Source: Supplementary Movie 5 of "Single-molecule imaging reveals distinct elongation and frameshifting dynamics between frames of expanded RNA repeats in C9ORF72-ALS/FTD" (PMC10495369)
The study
The authors use single-molecule imaging in living human cells to study how expanded GGGGCC repeat RNA from C9ORF72 (linked to ALS and frontotemporal dementia) is translated in its different reading frames (GA, GP, GR).

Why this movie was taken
It tests a two-colour reporter stably expressed in U-2 OS cells. An AUG start codon drives 24 HA tags followed by 70 GGGGCC repeats read in the GR frame, ending in a stop codon; 24 SunTags without their own AUG follow the repeats in the GA frame. Red: reporter mRNA (MS2 coat protein-RFP), tethered to the cell membrane. Magenta (HA): HA/GR-frame product, bound by an anti-HA Frankenbody-HaloTag. Green (ST): SunTag/GA-frame product, bound by scFv-sfGFP. Left: merge with clock (min:s); right: single channels ST, HA and RNA of a smaller area. Square and diamond outlines appear to mark one followed mRNA and its tag signal (not explained in the text). Green and magenta were taken every 5 s, red every 15 s; the file covers 10 min of a 30 min recording. White scale bar, length not known.

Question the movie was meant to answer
Which tag signals, if any, coincide with a single repeat mRNA, and how does this change over time?

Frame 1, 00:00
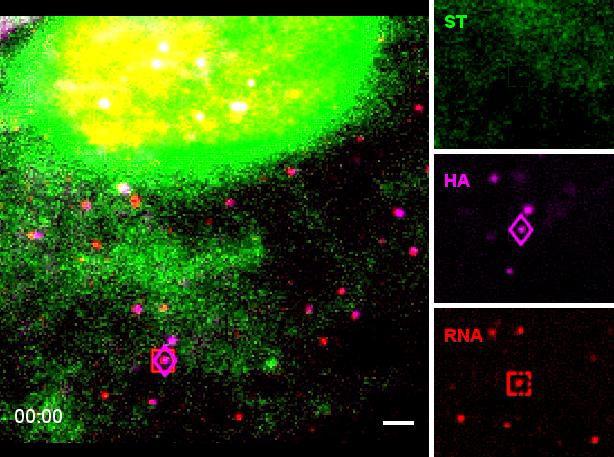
In this U-2 OS cell, ribosomes that start at the reporter's AUG make the HA tags first, then enter the GGGGCC repeats in the GR frame and stop after them. As each HA tag emerges it binds the Frankenbody, so an HA spot on an mRNA marks nascent chains still held by ribosomes; it does not prove that they have crossed the repeats. SunTag can appear only if a ribosome reads through the repeats in GA, either by initiating without its own AUG or by shifting frame from GR. The experiment asks whether one mRNA supports both frames, and when.

At the start, the followed mRNA carries HA signal at its position but no SunTag spot above background, so it is probably translating from the AUG with GA output absent or undetectable. mRNAs elsewhere in the cytoplasm differ: several coincide with HA, others show little or none. A brighter HA spot beside the followed mRNA has no clear RNA partner and may be released product or an mRNA out of focus. SunTag probe fills the nucleus, probably as an unbound pool, and is only diffuse in the cytoplasm around the followed mRNA. One frame cannot exclude chance overlap; sustained co-movement would support true association.

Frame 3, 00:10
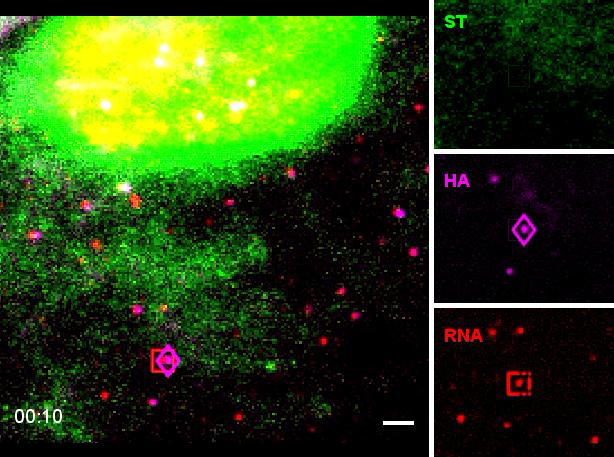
The followed mRNA keeps its HA signal for ten seconds, so the Frankenbody-bound chains are probably still held by ribosomes on this tethered mRNA rather than overlapping it by chance. The HA spot has shifted slightly to one side, but RNA is recorded only every 15 s and its image has not visibly changed, so this offset may reflect chain and mRNA moving together and is not evidence of release. Another HA spot, lying on a fainter mRNA nearby, also stays in place.

The brighter HA particle beside the followed mRNA behaves differently: it has moved slightly by 00:05 and is gone by 00:10, leaving only faint haze nearby. That fits a freely diffusing, finished HA protein leaving the focal plane, and makes a tethered mRNA unlikely; where it was made is unknown.

SunTag still shows no spot at the followed mRNA, so GA-frame output remains undetected. Ten seconds is too short to exclude it, because ribosomes typically need minutes to make a long tag array.

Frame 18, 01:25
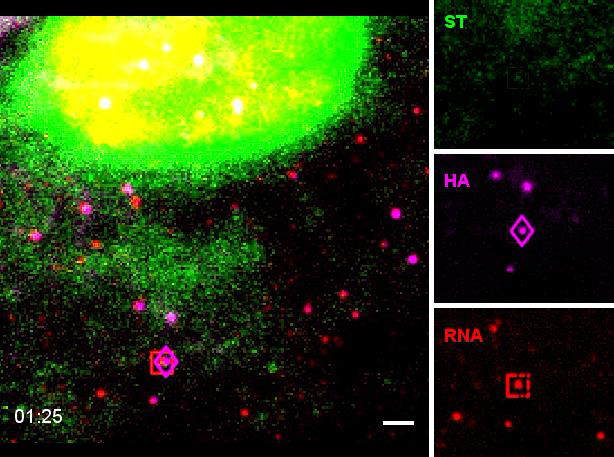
The followed mRNA keeps its HA signal through 01:25, while the spot stays beside the tethered RNA and wavers in brightness without a steady trend. More than a minute of association strengthens the case for ribosome-held chains, probably maintained as initiation at the AUG replaces finishing ribosomes; stalling in the repeats could also hold the signal. Neighbouring mRNAs show a similar small HA-to-RNA offset, so it is probably channel misalignment. SunTag forms no lasting spot here: a weak speck at 01:20 is the first hint of one, but it is barely above background again at 01:25.

Bright HA particles repeatedly appear nearby, blur out and reappear elsewhere; the one at 01:25 has no visible RNA partner. I earlier favoured a free finished protein, but a particle brighter than the followed mRNA's HA spot probably holds several chains, as a small cluster or a polysome with undetected RNA.

Next to the nucleus, a site with RNA signal combines HA and SunTag through 00:45, then loses most of its SunTag within seconds and keeps its HA. It may have carried GA product, but the high local probe background leaves this uncertain.

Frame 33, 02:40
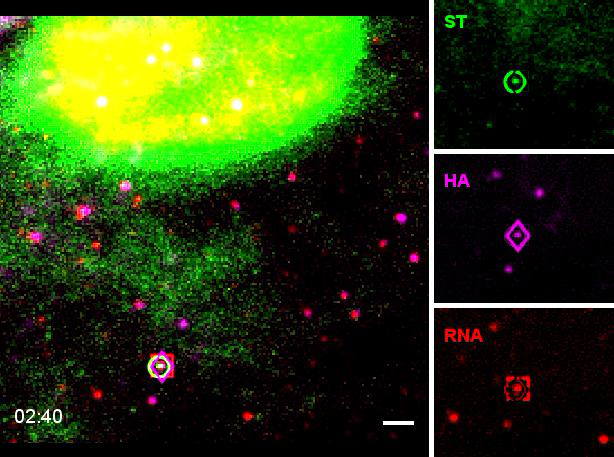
The followed mRNA has begun to show output in a second frame: a distinct SunTag spot is present at its position at 01:30, five seconds after being barely detectable, and it stays through 02:40. At least one ribosome has therefore probably crossed the repeats in GA and is making SunTags. The spot grows to nearly twice its 01:30 brightness by about 02:30, as expected if tags emerge and bind scFv one after another. Ribosomes in other SunTag reporters read 2–6 amino acids per second (PMC13090027), so a long array should take minutes to make; a ramp of this length could come from one ribosome, or from a second joining it.

HA signal persists here, flickering, so GA output adds to AUG-driven translation rather than visibly replacing it. From 01:55 HA is on average dimmer than before SunTag appeared, although a neighbouring HA-positive mRNA does not dim; overlap of the two signals in the compressed video may hide some HA, so this need not mean fewer chains.

One chain carrying both tags would mean a ribosome shifted from GR to GA; separate GR and GA ribosomes would mean GA initiated without its own AUG. Overlap cannot distinguish these routes. A minute of co-localisation makes chance passage of free GA product unlikely.

Nearby HA-positive mRNAs show no comparably clear SunTag spot, so detectable GA translation looks less common than HA synthesis here.

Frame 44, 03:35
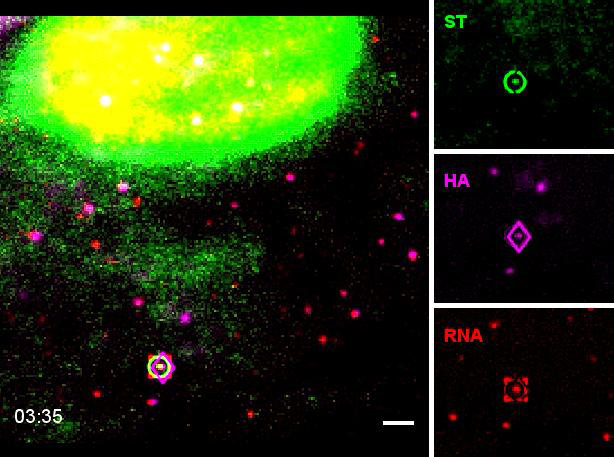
The followed mRNA keeps both outputs: HA and a SunTag spot stay with its tethered RNA through 03:35, so the GA-frame signal has now lasted about two minutes. That supports nascent GA chains held by ribosomes over a passing free product. The SunTag spot, which had been brightening until about 02:45, has stopped growing and by 03:35 is somewhat dimmer. Probably most of the array is already exposed on a chain whose ribosome is slow to finish, and bleaching may explain the decline, because the unbound probe around it fades over the same time. The HA-positive mRNA just beside it still shows no SunTag spot. A small fixed SunTag speck without HA or RNA recurs nearby, so not every SunTag spot marks a translating mRNA.

The HA particle without visible RNA stays in one small neighbourhood, almost vanishes at 03:15 and is back by 03:25. Moving in and out of focus while loosely confined fits a cluster or out-of-focus polysome, though replacement by another particle is possible.

The site next to the nucleus repeatedly combines HA with SunTag signal here, so the earlier loss was not lasting; it may be a second site with both products, though probe background there remains high.

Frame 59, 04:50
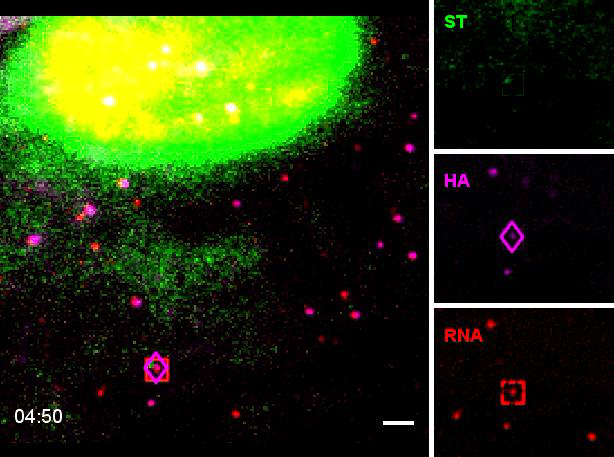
The followed mRNA keeps GA-frame output through 04:45, more than three minutes after SunTag first appeared, and its SunTag spot recovers from a dim spell around 03:40–04:10 to its earlier brightness or slightly more at 04:25–04:45. By 04:50 the spot has nearly gone, leaving only a weak speck off to one side, while HA and RNA remain but are dimmer too. Release of a finished GA chain could remove SunTag this abruptly, but dimming in all three signals favours the mRNA moving slightly out of focus. One weak frame cannot decide: at 04:10 the SunTag outline was missing although a spot was still there. Sustained loss with HA remaining would favour release of GA product while AUG-driven translation continues.

The neighbouring HA-positive mRNA still shows no clear SunTag. The HA particle without RNA again blurs, reappears displaced, is bright at 04:40–04:45 and gone by 04:50, which fits an untethered particle crossing the focal plane. Next to the nucleus, SunTag coincides with HA until about 04:25 and then sinks towards the probe background while HA stays bright, so GA signal at this possible second site comes and goes.

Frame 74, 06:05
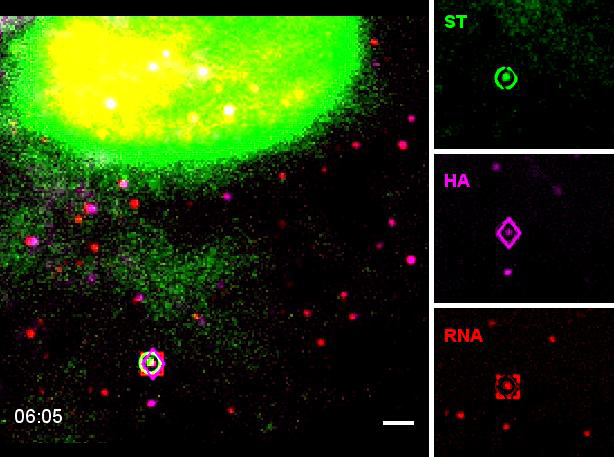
The followed mRNA is still making or holding GA product: its SunTag spot flickers between 04:50 and 05:05, is clear from 05:10 and present through 06:05, where it looks brighter than in most earlier frames. The dimming at 04:50 was therefore not a lasting release of GA chains; the weak speck was probably the same spot. A replacement ribosome arriving within seconds is less likely, since a new chain would need time to build enough tags.

During this dim spell the mRNA itself moves toward the nucleus by about a third of the scale bar's length, and its RNA signal weakens as well, so a brief excursion out of focus probably explains the dimming. HA and SunTag make the same move, while nearby mRNAs stay where they were. Drift of the whole field therefore cannot explain it, and both tags are very probably attached to one mRNA. HA stays dim but present, so GA output still accompanies AUG-driven translation. More than four minutes of SunTag signal fits slow passage through the array or several GA ribosomes; the brighter spot could mean more exposed tags, but one frame cannot show a trend.

The neighbouring mRNA has brighter HA at 06:05 and still no SunTag, so strong HA signal does not by itself bring detectable GA output.

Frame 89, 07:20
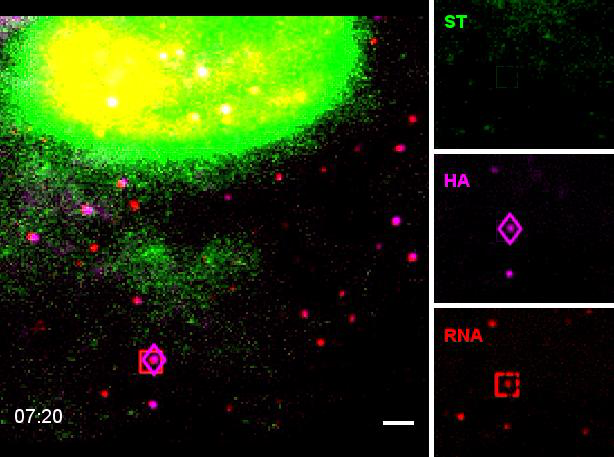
The followed mRNA has probably released its GA-frame product while continuing AUG-driven translation. Its SunTag spot is still strong at 07:05, almost gone at 07:10 and absent at 07:20, while HA and the tethered RNA remain. Both are bright at 07:10 itself, so loss of focus is a poor explanation, unlike the dimming at 04:50, when all three signals weakened together.

The GA signal lasted about five and a half minutes, then vanished within one 5 s step from a level that had held since 05:10. That fits one ribosome, or very few, finishing or abandoning GA synthesis with no detectable successor. Many GA ribosomes would more likely leave stepwise, and bleaching of several scFv-sfGFPs would usually be gradual. No released GA particle can be followed, so normal termination and premature drop-off remain indistinguishable.

HA persistence shows that other HA-bearing chains remain on the mRNA, but does not reveal whether the lost GA chain also carried HA tags, so the frameshifting question stays open. HA looks brighter in the same step; new chains could not be made that fast, so the dimmer HA during the bout probably owes something to overlap with SunTag in the image.

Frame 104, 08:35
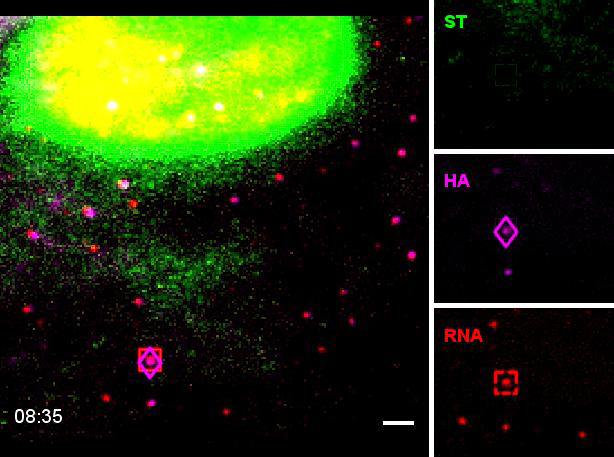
The followed mRNA has stayed without detectable GA output, so the loss at 07:10 now looks like a lasting end to that bout rather than a dim spell. SunTag is missing throughout to 08:35, almost a minute and a half, while HA remains on the tethered RNA. This strengthens the case for release of the GA chain with AUG-initiated chains still on board. HA alone cannot show whether ribosomes are actively turning over or partly stalled in the repeats.

No later ribosome has visibly replaced the lost GA signal, so successful passage into the SunTag frame is probably infrequent compared with AUG initiation. A new ribosome would need time to expose enough tags, so this gap does not show that the mRNA has stopped GA translation.

HA on this mRNA is somewhat dimmer from 08:15 to 08:35, while several other mRNAs keep bright HA, so the dip is not shared by the whole cell; it could reflect fewer chains or a local focus change. The mRNA nearest the nucleus keeps HA, and its SunTag contribution varies but is evident again at 08:35.

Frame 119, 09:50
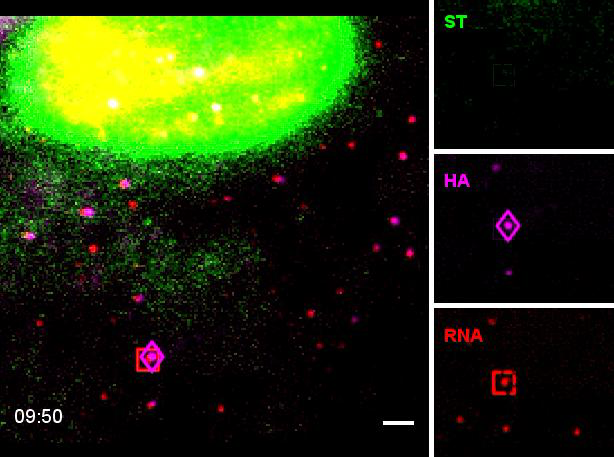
The followed mRNA goes on holding AUG-driven chains without detectable GA output. SunTag is absent through 09:50, now more than two and a half minutes after it vanished, while HA stays with the tethered RNA. GA translation here thus looks like a discrete bout within longer-lasting HA signal, probably one or a few ribosomes crossing the repeats in GA, though a new ribosome still short of enough SunTags would go unseen. HA is brighter again from 08:50, so the 08:35 dip was a brief fluctuation. By 09:50 HA sits slightly to one side of the RNA, but less frequent RNA sampling makes this weak evidence of detachment.

An HA particle without RNA lies near this mRNA, compact and bright at 09:30, diffuse at 09:40 and gone by 09:50. It probably diffused through, since the mRNA keeps its own HA. The neighbouring mRNA still has HA without SunTag, and the perinuclear site still varies in SunTag over high probe background.

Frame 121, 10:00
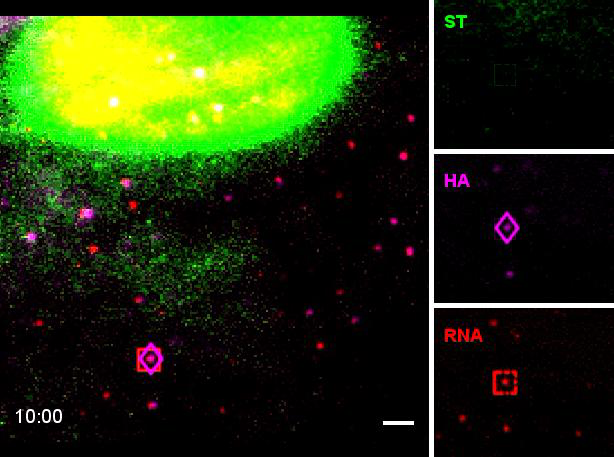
The followed mRNA ends this segment still holding AUG-driven chains with no detectable GA output, now almost three minutes after SunTag vanished. HA again sits over the RNA when the RNA image refreshes at 10:00, so the small offset at 09:50 was not detachment. HA is dimmer at 10:00, but one frame cannot separate loss of chains from flicker. This mRNA therefore supported both frames for about five and a half minutes and only HA synthesis was detectable before and after, which fits rare, intermittent GA translation. Whether GA ribosomes frameshifted or initiated on their own remains unresolved.

Another diffuse HA particle appears beside this mRNA at 09:55 and has nearly faded by 10:00, again fitting an untethered particle passing through focus. Elsewhere, two spots with RNA signal at 09:50 show mainly HA at 10:00, a reminder that HA without visible RNA may still be an mRNA whose RNA signal is briefly undetected.

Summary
Ribosomes starting at the AUG make HA tags and then enter the repeats in the GR frame. SunTag reports ribosomes that have crossed the repeats in GA, either after shifting frame or after initiating without their own AUG. The followed, membrane-tethered mRNA carried HA from 00:00, with no lasting SunTag through 01:25. SunTag was distinct by 01:30, nearly doubled in brightness by about 02:30, then held a fluctuating plateau until 07:05. Between 04:50 and 05:10 it dimmed while the mRNA made a short move of its own and its RNA signal weakened too; both tags made the same move and nearby mRNAs did not, as expected for chains held by its ribosomes. SunTag was almost gone at 07:10 and stayed undetected through 10:00, while HA and RNA remained. The mRNA thus probably released a GA chain, or very few, while still holding AUG-driven chains. A nearby mRNA held HA without clear SunTag throughout. Next to the nucleus, another site showed both tags on and off, most strongly in the first 45 s, but over high probe background. HA fluctuated and looked dimmer during the SunTag bout, partly perhaps because the signals overlap, so neither its brightness nor its persistence measures initiation rate.

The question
One repeat mRNA coincided with HA throughout and with SunTag for about five and a half minutes, so GA output was an intermittent addition to HA synthesis. The movie answers clearly which tags coincide with this mRNA and when: HA alone at 00:00, both at 02:40, and HA alone again at 08:35 and 10:00. Frames at 01:25–01:30 and 07:05–07:10 bracket the changes; 04:50 is ambiguous alone. It answers only partly what this means for translation. The authors read the coincidence as a frameshift, and in their companion movie of a reporter without repeats HA-bearing mRNAs show no comparable SunTag spots, so the repeats matter. But their control with stop codons after HA in every frame also shows some SunTag with HA and RNA, so coincidence in one mRNA cannot tell frameshifting from separate GA initiation; that needs their relative frequencies. HA does not prove passage through the repeats in GR, and one mRNA over 10 of 30 minutes gives no frequency. No drug treatment shown here confirms that the signals are nascent chains; in another HA reporter, puromycin dispersed such spots within seconds (PMC6610143).

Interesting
First, GA signal rose over about a minute, stayed for more than four, and vanished within 5 s. The rise fits tags emerging at an ordinary elongation rate, and the single-step loss fits one chain or very few; the long plateau suggests a ribosome slow to finish, or a few overlapping. High confidence in the timing, low in the mechanism. Calibrating against single SunTag proteins and adding harringtonine would count ribosomes and time their run-off.

Second, the neighbouring mRNA kept HA for ten minutes without clear SunTag, even when its HA was bright. GA entry may be a rare chance event, or mRNAs may differ in repeat structure or integrity. I am fairly sure of the observation, unsure of the cause. Tracking many mRNAs for the full 30 minutes, beside the no-repeat and stop-codon controls, would help.

Third, HA particles brighter than the followed mRNA's HA spot came and went without visible RNA. They could be product clusters or polysomes with undetected RNA; low confidence. Puromycin, a second RNA label and a no-repeat reporter would separate these.

